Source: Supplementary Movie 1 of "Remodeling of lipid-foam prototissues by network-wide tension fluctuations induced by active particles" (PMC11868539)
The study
The authors build a synthetic, cell-free tissue mimetic, a millimetre-wide "lipid foam" of water-filled compartments, mostly 20-50 µm across, separated by lipid (DOPC) bilayers and immersed in water. It is made from microfluidic water-in-oil droplets centrifuged through an oil-water interface. It is roughly two-dimensional, but often has two or more stacked layers of compartments. They study its structure and mechanics; in other experiments they enclose swimming bacteria, but none are mentioned for this movie.

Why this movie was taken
It belongs to the mechanical tests of the foam. A water-filled glass micropipette, entering from the right, is held against the edge of the structure at constant suction. Greyscale image, single panel; the matching figure is described as phase contrast, and no fluorescent marker is shown. The printed clock runs from 0 to 23 s; scale bar 50 µm. White arrows drawn by the authors mark places of interest.

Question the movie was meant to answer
How do the compartment at the pipette mouth and the rest of the structure respond to constant suction?

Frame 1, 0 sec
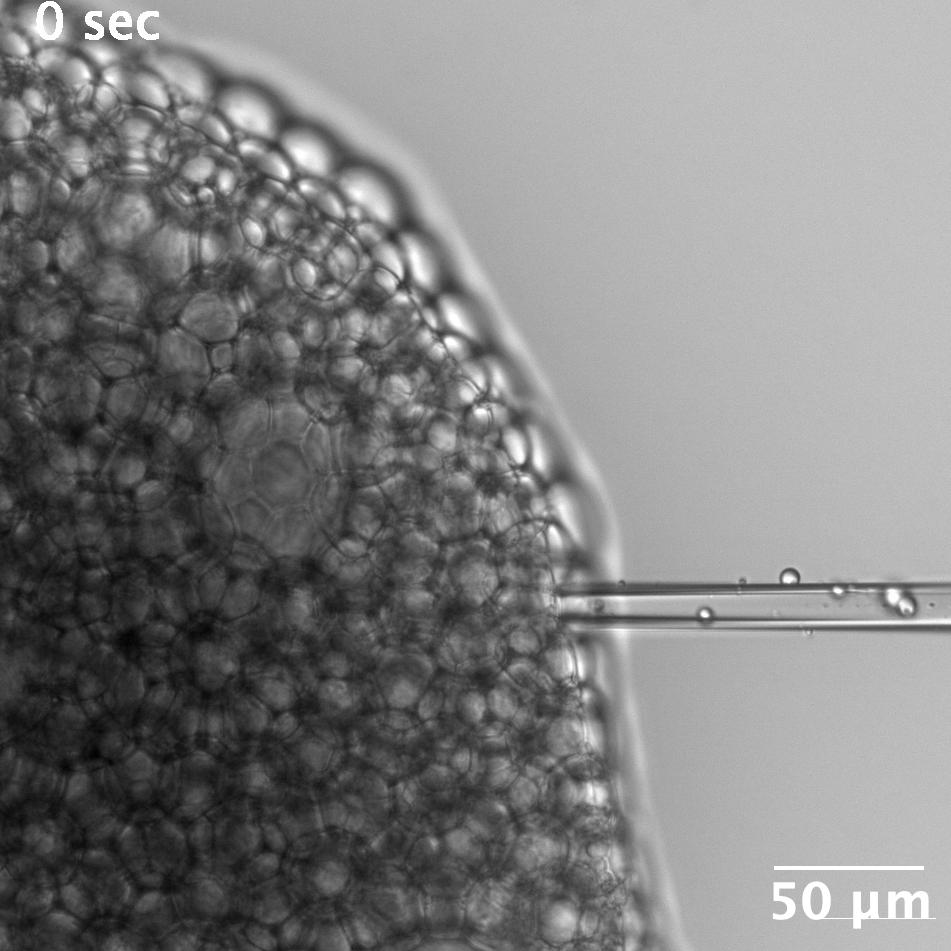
The lipid foam is a cell-free packing of water compartments held together by adhesion between their lipid-coated surfaces. Where two compartments meet, their DOPC monolayers should pair into a bilayer, while the outer rim faces the surrounding water. As in other foams, tension in these films sets the shapes: crowded compartments press into polygons, and free surfaces round up. Both are visible here, with polygonal walls in the interior and bulging compartments along the rim. Overlapping outlines and the dark, scattering interior indicate stacked layers, so some apparent contacts are only superimposed. The faceted rosette inland from the rim is probably a large compartment seen with its neighbours pressed against or lying over it.

Bilayers are fluid but usually rupture after gaining only about 2-4% in area (PMC8564416), so suction tests several outcomes: the compartment at the mouth could deform and hold, break, or be pulled loose, while its neighbours could stretch elastically or slide and swap contacts, as in a plastic foam.

At the start, the pipette, with a bore of about 7-8 µm, narrower than many rim compartments, already rests against the edge. No long tongue of membrane is evident inside it, and the nearby rim looks continuous. The foam appears intact, though one frame cannot show whether it is already under load or flowing.

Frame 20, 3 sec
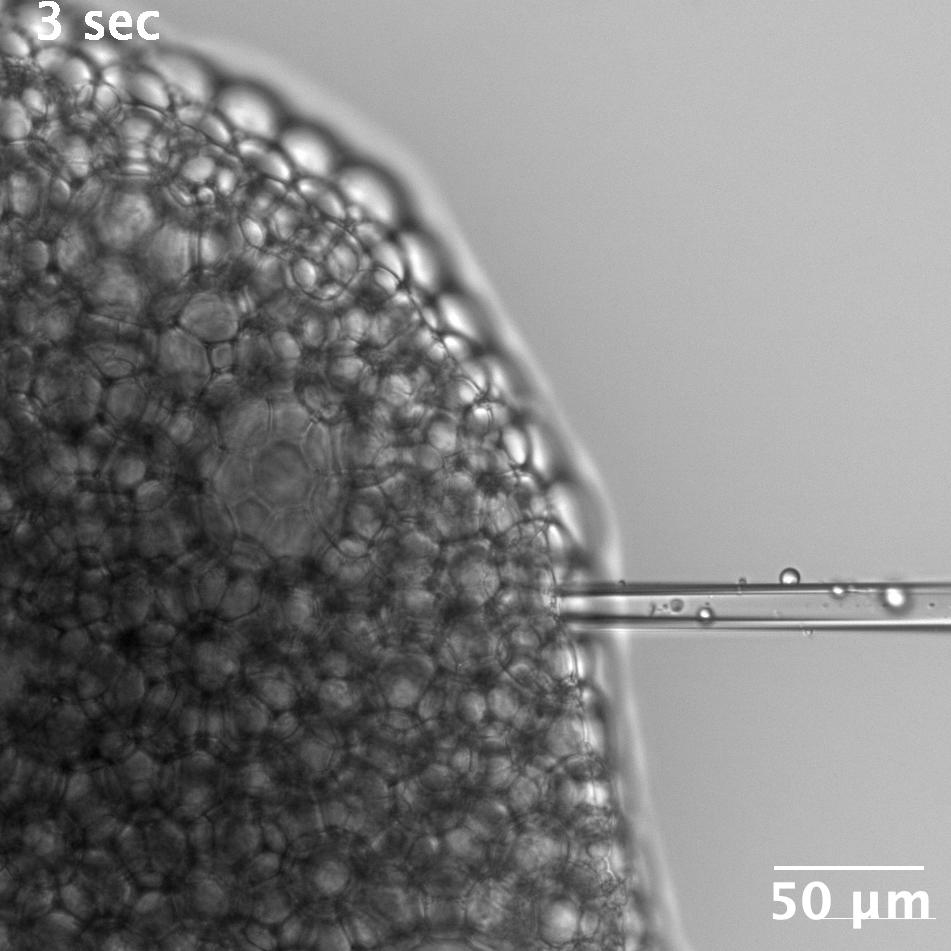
Suction is now drawing material into the pipette, while the foam beyond about 30 µm from the mouth holds its shape. For roughly the first second nothing moves. Then a small cluster of particles just inside the mouth travels about 26 µm up the bore by 3 s, slowing from about 17 to 10 µm/s, and a free droplet farther along is carried out of view. Droplets stuck to the glass stay put, so the water column itself is moving.

This flow has two possible sources. The compartment at the mouth may be sending a tongue of lipid-bounded water into the bore, or outside water may be leaking past an imperfect seal. A short curved edge trailing the particles, about 31 µm inside by 3 s, could be the tongue's cap, but it does not span the bore. In so narrow a bore, a tongue that long would hold about 1.4 pL, the whole volume of a 14 µm compartment, so a small source should change visibly. One small compartment about 16 µm from the mouth does lose its clear outline gradually after about 1.5 s; it may be draining, or being shifted by a neighbour that is. Elsewhere no contacts swap: any load is still very local or too weak to make the foam yield.

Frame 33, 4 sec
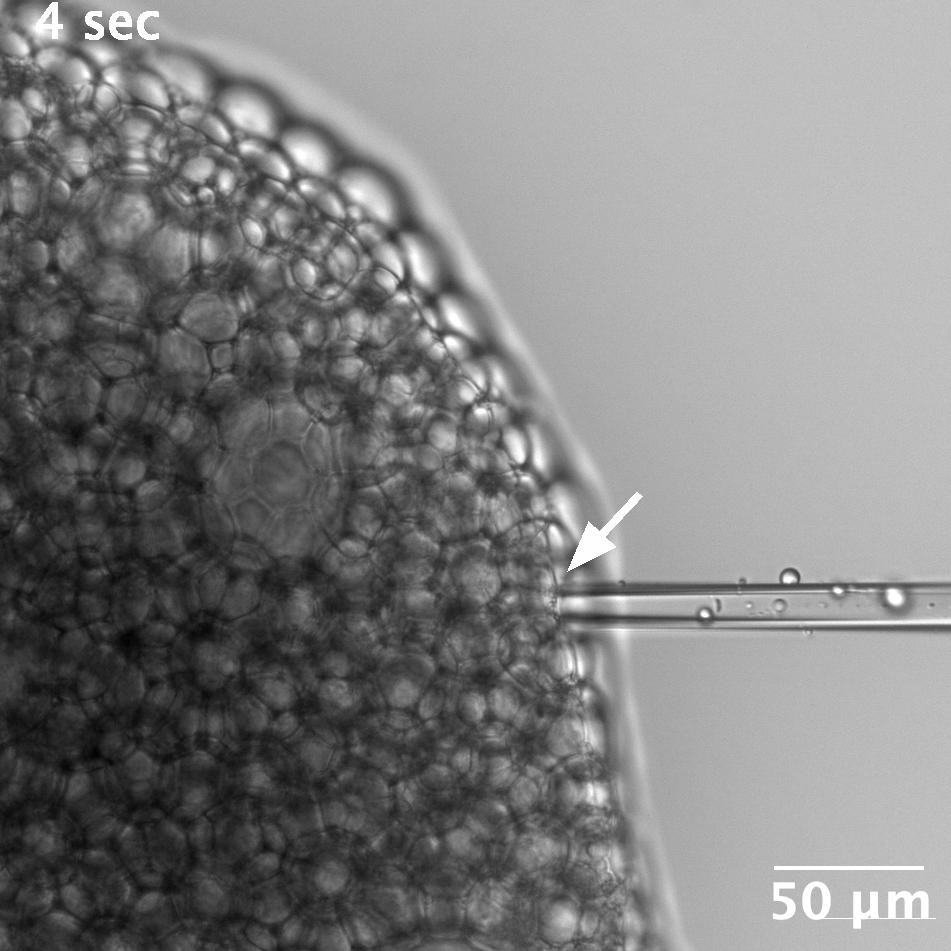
The compartment at the mouth is probably now being drawn up the pipette as a lengthening tongue, and the tongue is speeding up. The best evidence is the thin curved edge across part of the bore, bowed away from the foam, as an advancing membrane cap would be. It moves about 21 µm farther, to roughly 52 µm from the mouth, at about 7 µm/s at first and 12-17 µm/s later. Droplets ahead of it travel about 34 µm; water pushed by a plug flows faster along the bore's centre, so this fits, though leakage is not excluded. Acceleration under constant suction suggests that resistance at the mouth is falling, as if films or contacts holding the compartment were giving way.

A tongue this long would hold about 2.3 pL, the whole volume of a 16 µm compartment, but would have about half as much membrane again as that sphere, far more than a bilayer gains by stretching a few percent. Extra lipid probably comes from a larger source compartment flattening, adjoining films or residual lipid reserves.

At the arrowed contact beside the mouth, the walls show no clear break. The small compartment about 16 µm from the mouth keeps changing its outline, while packing beyond about 30 µm is unchanged, so deformation appears confined to the aspirated compartment and its closest neighbours.

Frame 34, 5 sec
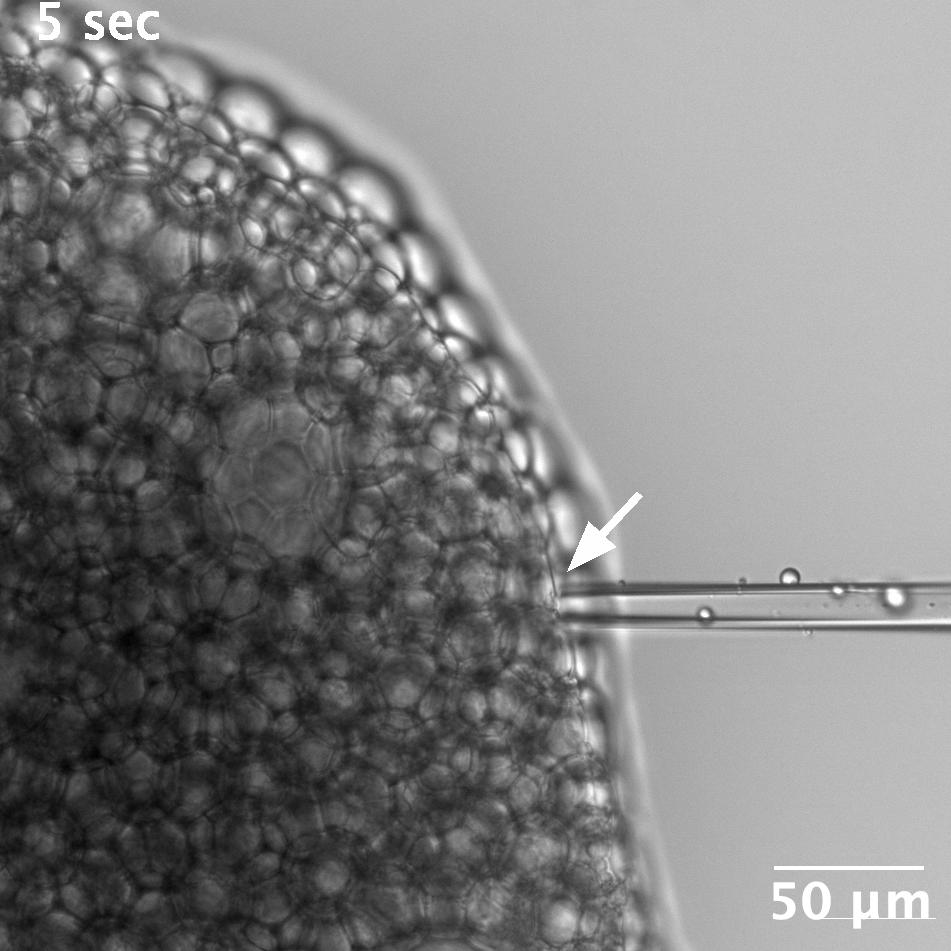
The compartment at the mouth has probably ruptured or been pulled free, and its neighbours along the rim are now moving toward the vacated place. The curved edge taken for the membrane cap is gone from the bore, along with the free droplets ahead of it, while droplets stuck to the glass remain. This is a single step of about 0.16 s. To leave view intact, the cap would have had to cover nearly 80 µm in that time, about 500 µm/s, against roughly 15 µm/s just before. Such a surge fits a sudden loss of resistance, though the cap may instead have burst inside the bore.

At the arrowed contact, the arched film and small bright compartment are no longer visible, and a nearly straight wall runs down to the mouth. The adjoining rim packing, on the arrow's side of the pipette, slides toward the mouth by about 2 µm at 43 µm away, 1.5 µm at 58 µm and under 0.5 µm at 100 µm; on the other side it moves less than 0.2 µm. Probably the surviving films re-tensioned and neighbours began to close the gap. The rosette and the distant rim barely move, so the foam has not come apart, but the strain already reaches several compartments away.

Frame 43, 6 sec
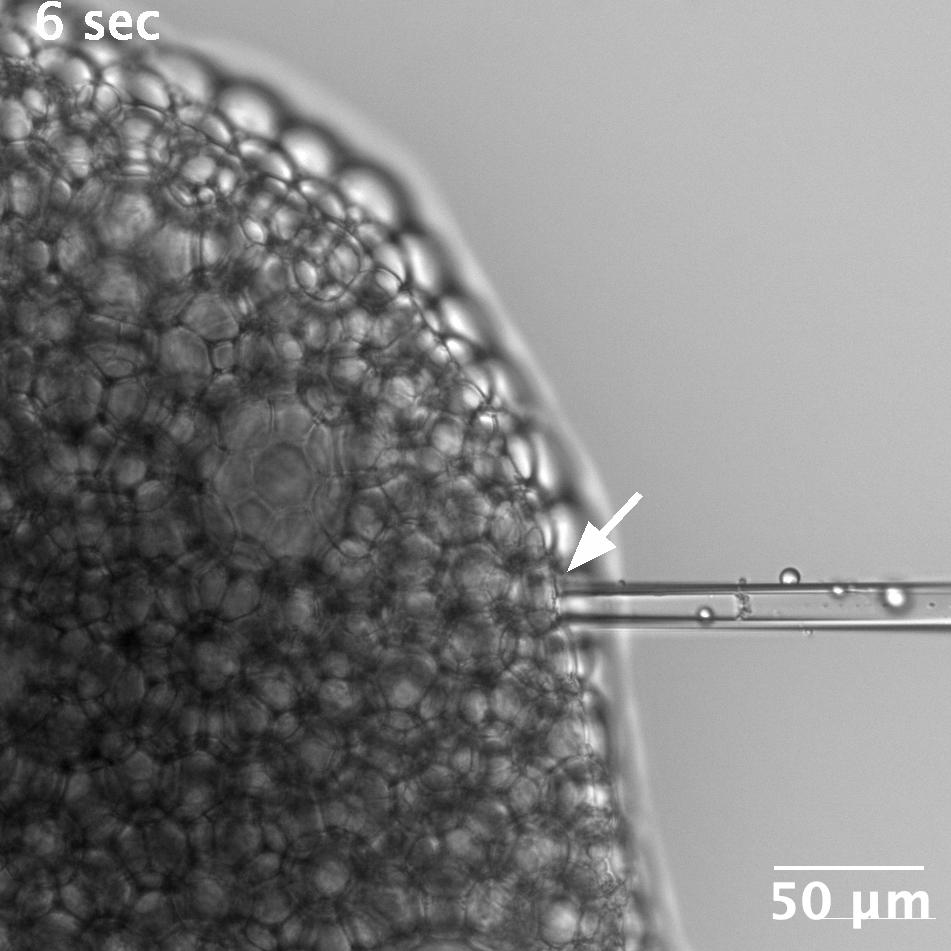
Neighbouring compartments now flow into the lost one's place, and one has probably resealed the mouth and sent its own tongue up the pipette. A new ragged front, likely a membrane cap carrying crumpled lipid from the broken films, is already about 25 µm inside early in the interval. It passes 40 µm at roughly 70 µm/s, then slows to about 8 µm/s near 60 µm without stopping. Since suction is constant, an open bore should keep drawing water freely, so this slowing suggests that something at the mouth resists again: probably a lipid-bounded compartment whose film tension and limited spare membrane increasingly oppose the pull. Partial clogging by lipid debris is an alternative.

At the arrow, the straight wall gives way to a different arrangement of films. The rim on that side has by now slid toward the mouth since the loss by more than 4 µm nearby, about 3.5 µm at 58 µm and 1 µm at 100 µm, but less than 1 µm on the pipette's other side. The rosette stays put. About 150 µm away, small films also change pattern near 6 s, including a new straight wall across one compartment. The foam therefore yields by loss and replacement at the mouth, with a graded inflow around it and a first small response far inside.

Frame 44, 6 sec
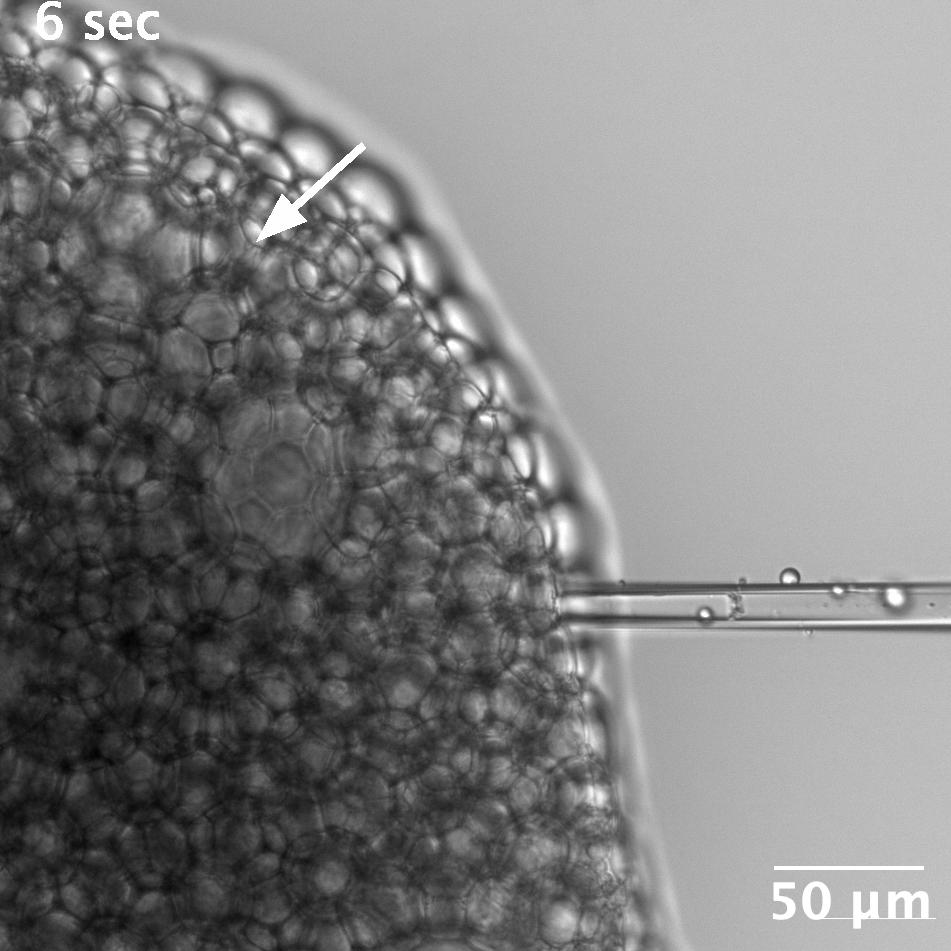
The foam has not advanced here: the movie repeats an image from about a third of a second earlier while the authors' arrow moves to a new place. The ragged front sits about 2 µm closer to the mouth only because this is its earlier position, so it gives no evidence that the tongue is recoiling or that film tension has reached balance with the suction. The tongue was still creeping inward, at several micrometres per second, when last seen.

The arrow now points to compartments roughly 150 µm from the mouth, which suggests the authors look for a response well beyond the aspirated site. At the moment repeated here, the small bright compartment there and the large round outline beside it are both intact, and no contact at the arrow has visibly swapped. Stress may nevertheless already reach that region through the connected films: the packing there had shifted a few tenths of a micrometre toward the pipette after the mouth compartment was lost.

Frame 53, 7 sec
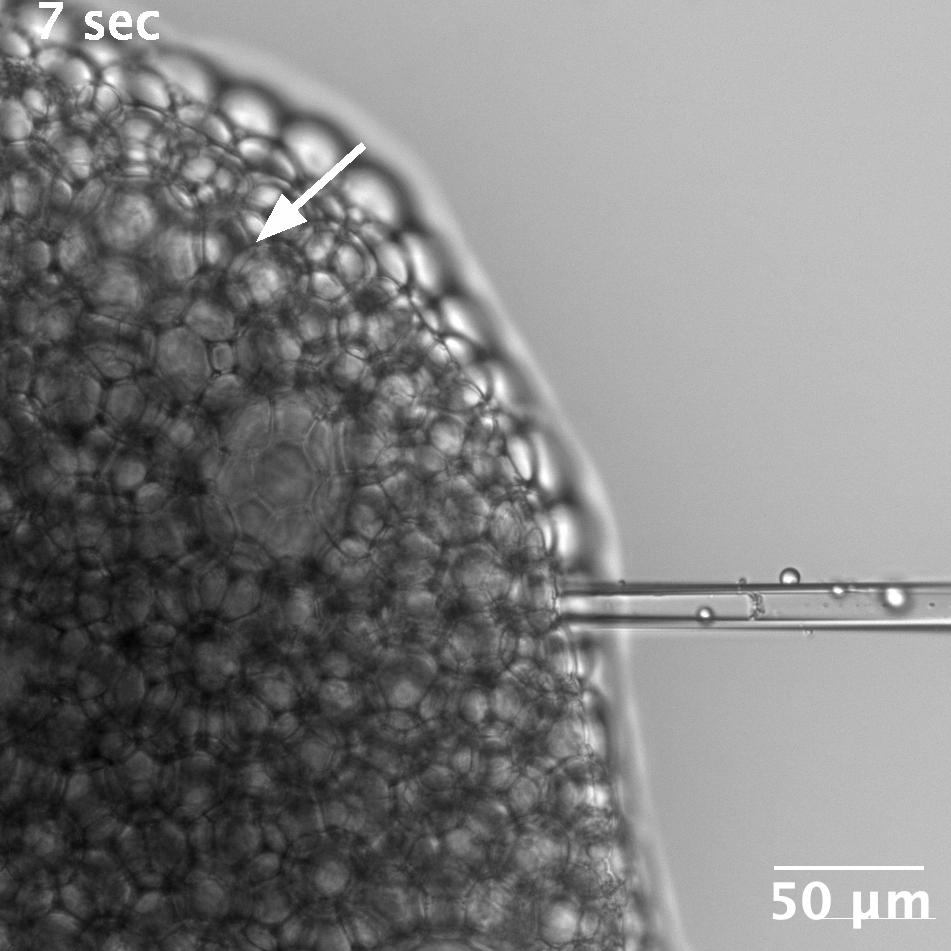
The foam has now yielded at a second site, about 140 µm from the mouth, and the failure seems to travel outward to it. After the brief replay, a rim contact about 70 µm from the mouth snaps into a new wall pattern, with smaller shifts between 45 and 100 µm. About 0.16 s later the films beside the arrow begin to move, and within another 0.3 s they reorganize abruptly: the large round outline breaks up into a different pattern of walls, and a rounded, mottled compartment about 25 µm wide appears next to it. A neighbour swap between layers, or a film rupture that merged or emptied a compartment, could produce this; the overlap prevents a choice.

The order fits stress handed from contact to contact until it reached a weak site that had already begun to shift, much as separated neighbour swaps propagate in dry two-dimensional foams (PMC10042865), though coincidence remains possible. The front in the pipette gives no matching jump: it keeps slowing, from about 8 to 2-3 µm/s, and ends near 65 µm. The distant failure is therefore probably not driven by a fresh slip at the mouth, and the tongue is still approaching balance. The response is no longer confined to the mouth: the foam seems to relax through scattered, sudden events.

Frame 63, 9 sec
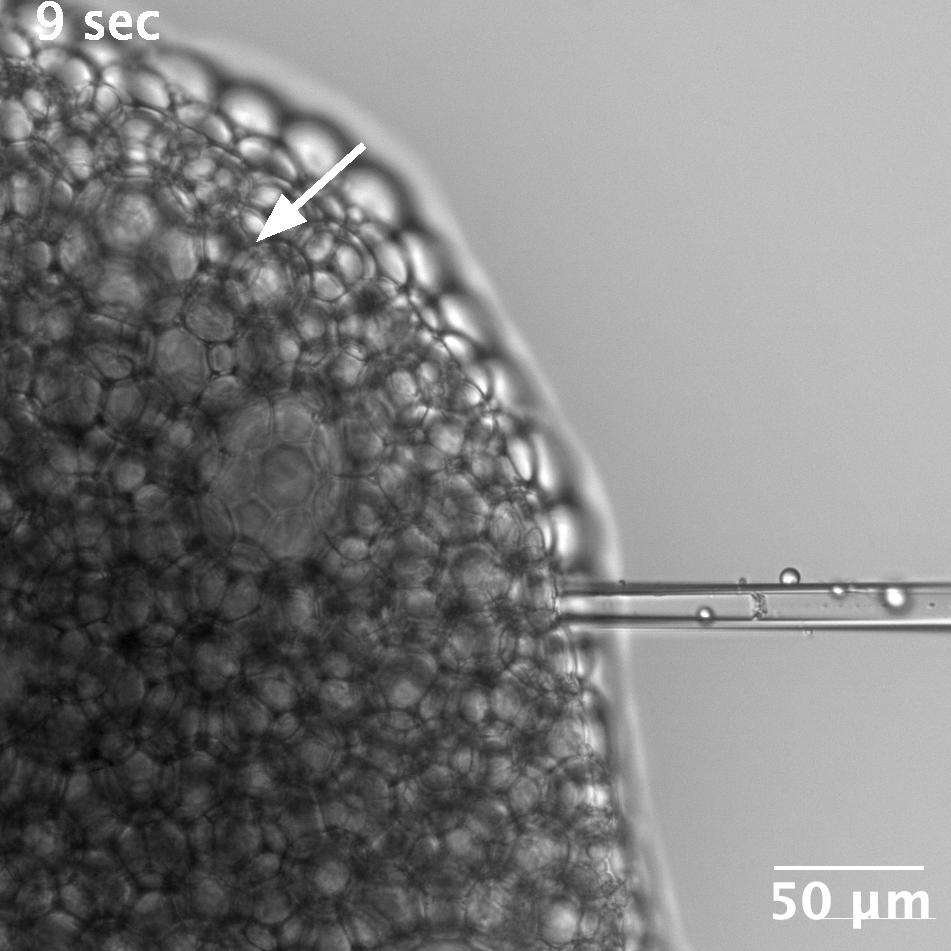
The foam has probably yielded at a third site, between the rosette and the rim and about 75-120 µm from the mouth, in the stretch that had mostly stayed in place during the previous event. In the first half second, the second failure is still spreading: compartments just beyond the arrow, about 150-185 µm from the mouth, adjust in small steps. After a short lull, the paired arcs along the rosette's rimward side fade in the last half second or so, and the small compartments between it and the rim begin to take up a new pattern. The wall pattern over the rosette also shifts while its broad outline persists, as expected if other compartments lie above or below one large compartment; a slight focal shift could exaggerate this.

Near the arrow, the mottled compartment persists with only small shape adjustments, so that rearrangement was not elastic and reversible. The front in the pipette wavers by less than 1 µm around 65 µm, dipping and then recovering, without a matching jump. This event was therefore probably not triggered by a new slip at the mouth; stress passed on by the earlier failure, or slow adjustment of the films, may have tipped another weak contact.

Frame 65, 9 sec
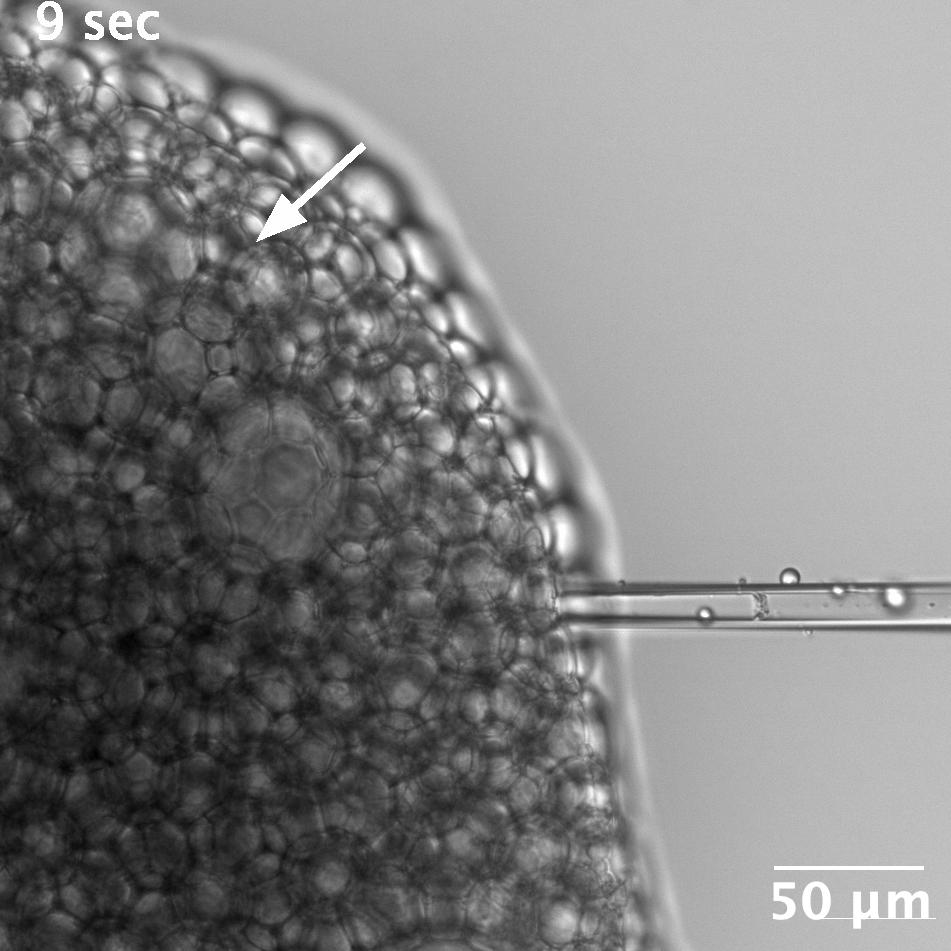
The third failure is spreading rather than stopping beside the rosette. Within about a third of a second, the small compartments in the band between the rosette, the arrowed site and the rim exchange one wall pattern for another in two successive steps, the second while the first is still settling. The band lies roughly 80-125 µm from the mouth, so it bridges the two earlier distant sites. This looks like a short avalanche: when one contact swaps or a film breaks, its load passes to neighbours that are already close to yielding. Compartments moving between layers could also produce the new patterns.

The rosette and the mottled compartment keep their outlines, and the nearest rim compartments shift only by a few micrometres, which argues against a focus change and against bulk flow. The front in the pipette advances less than about 1 µm, so the cascade is probably fed by stress stored in the foam, with no new slip at the mouth.

